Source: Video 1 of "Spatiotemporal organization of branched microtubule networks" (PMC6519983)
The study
The authors use cell-free cytoplasmic extract from Xenopus laevis eggs to study branching microtubule nucleation, in which new microtubules arise from the sides of existing ones. They image networks at single-microtubule resolution, compare them with computer models, and alter the proteins involved.

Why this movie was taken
It is the basic description of one representative network in extract with no protein depleted. RanQ69L (10 µM), a constitutively active form of the small GTPase Ran, is added to induce branching, and sodium orthovanadate to prevent motors from gliding the microtubules. Microtubules are labelled with Cy5-tubulin (red); EB1-mCherry (shown in green) marks growing plus-ends. Single panel, TIRF microscopy near the coverslip. The printed clock runs from 58 to 504 s, where 0 s is the estimated nucleation of the first (mother) microtubule; images were about 2 s apart (methods: 0.5 frames per second), and the file repeats frames. Scale bar 10 µm.

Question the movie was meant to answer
Where along existing microtubules do new ones appear, and how do the number and arrangement of microtubules change over time?

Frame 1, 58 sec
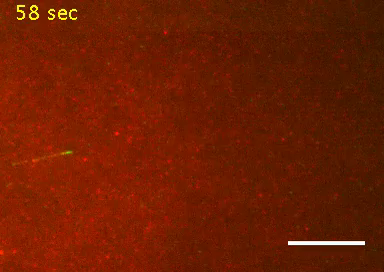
The system is egg cytoplasm without cells, holding the soluble tubulin and the nucleation machinery that a *Xenopus* egg stores for building spindles. Near chromosomes, Ran-GTP normally frees spindle assembly factors such as TPX2 from importins. Here RanQ69L, locked in the GTP state, does this throughout the extract. From other work, TPX2 and augmin bind the side of an existing microtubule and recruit the γ-tubulin ring complex, which templates a daughter at a shallow angle with the same polarity. Each daughter can in turn act as a mother, so numbers could rise autocatalytically. The movie asks where along the mothers these daughters arise, and how fast. Vanadate stops motors from gliding the filaments, so a new position should reflect nucleation or growth rather than transport.

At present the system is at its seed stage: one mother microtubule, about 8 µm long, with no resolvable branch. EB1, which binds the freshly added tubulin at a growing end, is concentrated at the tip on the right, making that the plus-end and fixing the polarity. That length at 58 s implies growth near 8 µm/min, though time zero is itself an estimate. Around it, Cy5-tubulin is mostly diffuse, a large unpolymerized pool; the scattered puncta may be small aggregates or surface-bound tubulin.

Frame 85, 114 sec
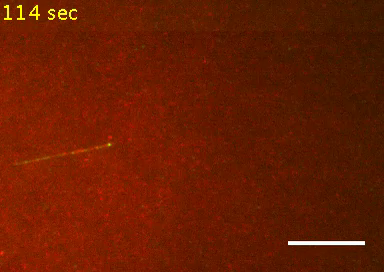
The mother microtubule is still elongating by adding tubulin at its plus-end, while no daughter visibly diverges from its side. It lengthens from about 8 to 13 µm while its minus-end stays in place, so growth, not gliding, moves the tip. The rate averages about 5 µm/min, so the earlier 8 µm/min looks too high for this period.

Growth is uneven. The EB1 comet weakens around 66–74 s, when the tip hardly moves, and is strong again by 78 s, after which the tip advances at about 6 µm/min. This probably reflects a brief pause with a reduced GTP-tubulin cap, though a tip lifting out of the TIRF field could also dim it.

Small EB1 spots appear along the shaft, the two clearest about 6 µm from the minus-end from roughly 86 s and about 8 µm from it from roughly 102 s. Both stay where they are, while the mother's own tip moves several micrometres. They are therefore better explained by EB1 held on the lattice than by plus-ends of growing daughters. RanQ69L is present throughout, so the lack of visible branches may mean that assembling the nucleation machinery on the lattice is slower than elongation.

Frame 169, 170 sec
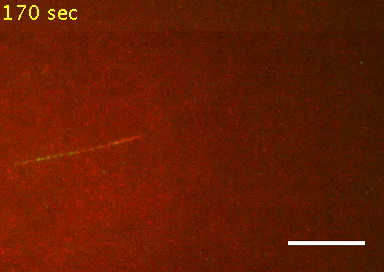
The mother microtubule keeps growing from its plus-end, from about 13 to 17 µm, and still no daughter visibly diverges from it. The average of about 4 µm/min is a little below the earlier rate because its pauses grow longer; while it carries a comet it still advances quickly, so tubulin supply is probably not yet limiting.

Growth again comes in bouts. EB1 marks the tip strongly until 128 s, fades by 132 s and returns at 142 s. Between these times the tip stays about 14 µm from the minus-end, so this is a pause without measurable shortening: the plus-end has probably lost most of its GTP cap but is stable enough not to collapse. The faint Cy5 spot about 1 µm ahead of it is not part of the microtubule; it sat there before the tip arrived, probably tubulin stuck to the glass. The comet fades and returns again, and from about 164 s it is gone and the tip has almost stopped, a further pause.

The EB1 spot about 6 µm from the minus-end is still in the same place, bright until about 152 s. A growing daughter's plus-end should have moved well over 1 µm, so this spot is better explained by lattice-bound EB1, or by a very short daughter that is not growing. The longer shaft offers more binding sites, but branching remains in its lag.

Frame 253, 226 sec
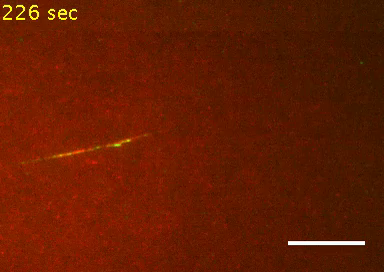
The lag appears to be ending: the first daughters are probably growing along the mother microtubule, nearly parallel to it. Until now shaft EB1 stayed in place, but at 188 s a bright spot about 6 µm from the minus-end starts to advance toward the mother's plus-end, and a second follows from about 4.5 µm at 198 s. Both move at roughly 6–9 µm/min, as growing plus-ends of the same polarity would. Cy5-tubulin also brightens behind them by 226 s, consistent with overlapping microtubules. The first sets out from the place where EB1 had lingered from about 86 to 152 s, so nucleation factors may already have been gathered there; nothing labelled here shows them.

A second pair of plus-ends appears abruptly at about 218 s, 12–14 µm from the minus-end, too far ahead to be the earlier two at that speed. They probably nucleated close by, only about 4–6 µm behind the mother's tip. One is slightly off the shaft by 226 s, perhaps a daughter diverging at a shallow angle.

Branching is therefore not confined to the oldest end. The mother's tip passed the second sites roughly 90–110 s before, and the first ones at least 130 s before, so lattice seems to need on the order of 1.5 min or more before it nucleates. In another movie of this study, GFP-TPX2 covers older lattice and lags behind the growing tip, which fits slow loading. The mother's tip advances only about 1 µm without a strong comet, so its growth has nearly stalled.

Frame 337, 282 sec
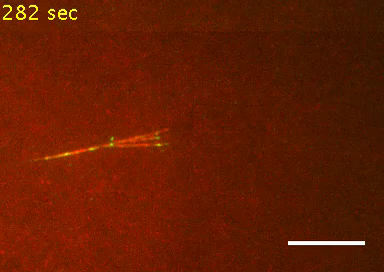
Branching is now unambiguous: the mother microtubule has become a small polar fan, with daughters splaying from it at shallow angles of up to about 15° and no EB1 comet seen heading the other way. The off-shaft EB1 spot at 226 s proves to be a daughter's plus-end, advancing at about 8 µm/min on average until 254 s, pausing, then growing again. A second daughter emerges between it and the mother from about 242 s at a similar speed, leaving at least three arms by 282 s.

The arms part about 12–13 µm from the mother's minus-end. The plus-ends of both daughters were first seen close to that point, so they probably nucleated near the fork, on lattice about 5 µm behind the mother's tip, although a hidden start farther back cannot be excluded. EB1 spots also keep appearing nearer the minus-end, one about 3 µm from it at 236 s, and advance toward the fork at about 8–9 µm/min. Nucleation is thus spread over the older two-thirds or so of the mother, and none is seen to begin on the newest few micrometres.

The mother's own tip hardly moves until about 254 s, when a comet that set out along the shaft at 218 s reaches it; the 2–3 µm of extension afterward may therefore belong to a daughter.

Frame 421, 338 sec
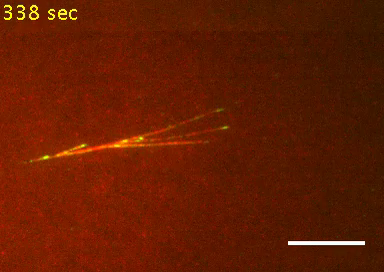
Branching continues on the older part of the network, while most of its arms lengthen. A new daughter separates from the shaft about 6 µm from the mother's minus-end. EB1 gathers there at about 316 s, its plus-end is just off the shaft at 318–320 s, and it advances at about 8–9 µm/min, so by 338 s a short arm points the same way as the mother at roughly 10°. This is close to where the first moving EB1 spot started at 188 s, so some stretches of lattice may nucleate repeatedly. The site is far behind the growing tips, although overlap could still hide a start nearer the minus-end.

A strong EB1 spot about 4 µm from the minus-end at 338 s, and a weaker one about 2 µm from it, may be further young daughters. The spots just past the fork are probably plus-ends that ran up the shaft, one of them traceable back to about 4 µm from the minus-end at 280 s.

The upper and middle arms average about 8–9 µm/min and keep strong comets for most of the interval, taking the fan to about 28 µm. The lowest arm loses its comet and nearly stalls after about 320 s. Since its neighbours keep growing, this looks like an individual pause, not tubulin depletion. Which microtubule templated each daughter remains unresolved.

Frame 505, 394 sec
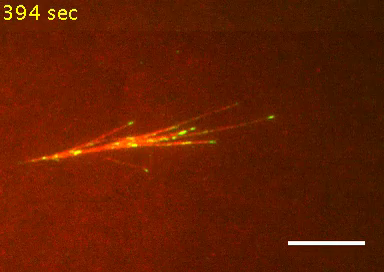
Branching keeps adding microtubules while the oldest arms slow, so the network thickens more than it lengthens. EB1 spots keep appearing within about 1–3 µm of the mother's minus-end, and the one suspected nearby at 338 s runs up the shaft at about 8–10 µm/min, supporting its identity as a young daughter. Distinct EB1 spots rise from roughly 16 to 25, though some may be lattice-bound, and total Cy5-tubulin in the network nearly doubles. Tubulin mass about doubled over the previous minute too. With a fixed number of plus-ends growing at constant speed the gain per minute would stay constant, whereas here it increases, so branching is already compounding, as expected if new lattice adds nucleation sites.

The arm that separated near the base grows at about 7 µm/min, and plus-ends past the fork fill the fan's interior. The middle arm slows from 356 to 376 s, then recovers, taking the fan to about 34 µm. The upper arm nearly stalls; the lowest regains EB1 by 394 s, perhaps from a daughter catching up.

A microtubule about 5 µm long appears below the shaft at 380–382 s, too suddenly for growth alone, so it probably tilted into the TIRF field. Its plus-end points with the fan, but its base is unresolved.

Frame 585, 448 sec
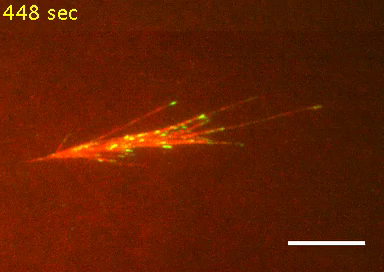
Branching goes on compounding: EB1 spots rise from roughly 25 to 36 and Cy5-tubulin mass grows by at least half again, merging into a dense bundle. From other work, microtubule numbers in RanQ69L extract rise exponentially for about the first 10 min before saturating (PMC10284841). Each daughter probably offers new lattice for nucleation here too, although the template of any one daughter is still hidden.

Microtubule mass rises steeply about 5–6 µm from the mother's minus-end, while the segment behind stays thin. Daughters extend forward, so mass must accumulate ahead of their starting points; many probably start near 6 µm. The thin segment is not inert, since an EB1 spot sets out about 2 µm from the minus-end at 420 s and runs forward at about 6–7 µm/min.

From about 412 s, EB1-marked daughters emerge along the underside and run forward at shallow angles, keeping the network polar. At 414 s a steeper branch emerges from the upper side about 6 µm from the minus-end. EB1 marks its outer tip then and again at 426–428 and 442–444 s, so its plus-end points outward; by 448 s it is about 3 µm long, at roughly 45° to the mother.

The longest arm still averages about 7 µm/min, taking the fan to about 40 µm, and the base arm speeds up after 428 s. The upper arm and the EB1-free microtubule below lag, so tubulin does not yet look limiting throughout.

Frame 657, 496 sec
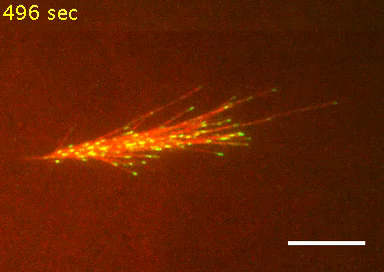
Branching now adds plus-ends faster than at any earlier time: distinct EB1 spots rise from about 36 to about 65 in 48 s, while the fan lengthens only from about 40 to 43 µm. Most added microtubule mass therefore comes from new daughters filling and widening the existing network.

The dense part still begins about 5 µm from the mother's minus-end, but the thin segment also nucleates. An EB1 spot about 2 µm from that end at 472 s runs forward along it until about 488 s. Another EB1-marked microtubule rises steeply from this segment at 454–460 s. At 466–470 s one leans back toward the minus-end, and an EB1 spot continues that way until 480 s. This may be the same flexible branch swinging about its foot or a separate backward-pointing daughter; either way it is a rare exception to the forward polarity. The steep branch near the base carries EB1 at its outer tip at 454–460 and 482–492 s but hardly lengthens overall.

The longest arm stalls until 464 s, then resumes at about 4 µm/min; the base arm slows after 456 s. Two daughters along the underside still advance at about 8–9 µm/min, one splaying at roughly 30°, and comets across the network average about 7 µm/min, much as before. General tubulin depletion is therefore unlikely, though pauses or local effects could slow individual arms.

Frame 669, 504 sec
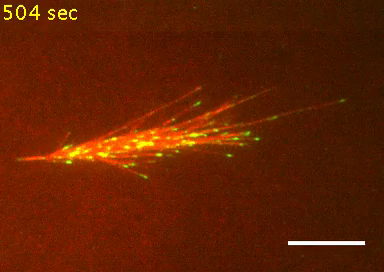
The network is still branching and growing in these last 8 s, but the interval is too short to resolve a further rise from roughly 65 EB1 spots. The longest arm recovers to about 7 µm/min, bringing the fan to about 43 µm. A second EB1 comet follows some 9 µm behind its tip at a similar speed, so this arm probably contains a daughter running alongside an older microtubule. Daughters along the underside advance at about 9–10 µm/min, while one upper arm loses its comet and stalls. Such mixed behaviour again points to individual pauses rather than tubulin depletion.

Near the base, an EB1-marked daughter advances just off the underside, and another spot emerges beside the foot of the steep branch, so old lattice still appears to nucleate. The thin minus-end segment brightens along its whole length by 502 s, too fast for growth, so it probably settled deeper into the TIRF field. EB1 then sits at its far end, which could belong to a short backward-pointing microtubule lying along it.

Overall, a slow start on lattice at least about 1.5 min old has given way to compounding branching in one largely polar fan, although individual mother–daughter links stay hidden.

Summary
In this egg extract, RanQ69L keeps branching factors active, so existing microtubules can template daughters from their sides. From other work, TPX2, augmin and the γ-tubulin ring complex do this; none is labelled here. From 58 to 170 s a single mother microtubule grows from about 8 to 17 µm, in bouts, with its EB1 comet coming and going, some EB1 spots fixed on its shaft and no resolvable branch. The lag ends at 188–218 s, when EB1 spots start to move along the shaft from about 4.5 and 6 µm, and then from 12–14 µm, from the minus-end. By 282 s daughters splay into at least three arms from a fork about 12–13 µm from that end, and around 316–338 s another arm leaves the shaft at about 6 µm. Distinct EB1 spots rise from roughly 16 at 338 s to 25 at 394 s, 36 at 448 s and about 65 at 496 s, while the fan reaches about 43 µm. Nearly all resolved plus-ends point forward, so shallow-angle branching amplifies the mother's polarity; an EB1-marked end heading back near the minus-end at 466–480 s is a rare exception. Plus-ends still average about 7 µm/min late on, which argues against general tubulin depletion.

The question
The movie answers this partly. New microtubules appear along the older two-thirds or so of the mother, both near its minus-end and up to about 4–6 µm behind its tip, but none is seen to begin on the newest few micrometres. The earliest sites were on lattice at least about 90 s old. That fits slow loading of branching factors, and GFP-TPX2 in another movie of this study covers older lattice and lags behind the tip. Number and arrangement are clearer: one microtubule until about 188 s, a few arms by 282–338 s, then a dense, polar, forward-pointing fan. The rise is steadily compounding rather than switched on late: tubulin mass about doubles per minute from 282 to 394 s and somewhat more slowly after. This agrees with the exponential early rise reported for RanQ69L networks (PMC10284841). It supports autocatalysis, but exact nucleation sites and mother–daughter links stay hidden by overlap, and late counts are minimum estimates. One network cannot establish a general rule.

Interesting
1. The last 4–5 µm at the mother's minus-end stay thin, although this lattice is the oldest. Geometry explains part of it, because daughters grow forward and mass accumulates ahead of where they start, and a few EB1 comets do start within 1–3 µm of the end. Age alone may still not set nucleation. Moderately sure, since this segment's brightness also varies with depth. Imaging labelled augmin or γ-tubulin ring complex alongside 3D imaging would test it.

2. Branching seems to recur about 6 µm from the minus-end: EB1 lingers there from about 86 to 152 s, the first moving spot leaves it at 188 s, an arm separates close by at about 316 s, and a steep branch at 414 s. A lasting cluster of nucleation factors, or a lattice defect, could do this; coincidence is possible. Low to moderate confidence. Labelled TPX2 or γ-tubulin followed over time in the same network would show it.

3. The mother averages about 5 µm/min including pauses, and about 6 µm/min while it carries a comet, whereas plus-ends in the branched network average about 7–9 µm/min. Pauses explain only part of the difference; tip factors, or conditions changing with time, may explain the rest. Comparing unbranched microtubules and daughters growing at the same time, across many networks, would help.

4. The steep branch near the base leaves at roughly 45° with EB1 at its outer tip, yet stays about 3 µm long. It may be a branch held at an unusual angle, or one tilting out of the TIRF field. Low confidence; 3D imaging with labelled γ-tubulin would show its attachment.

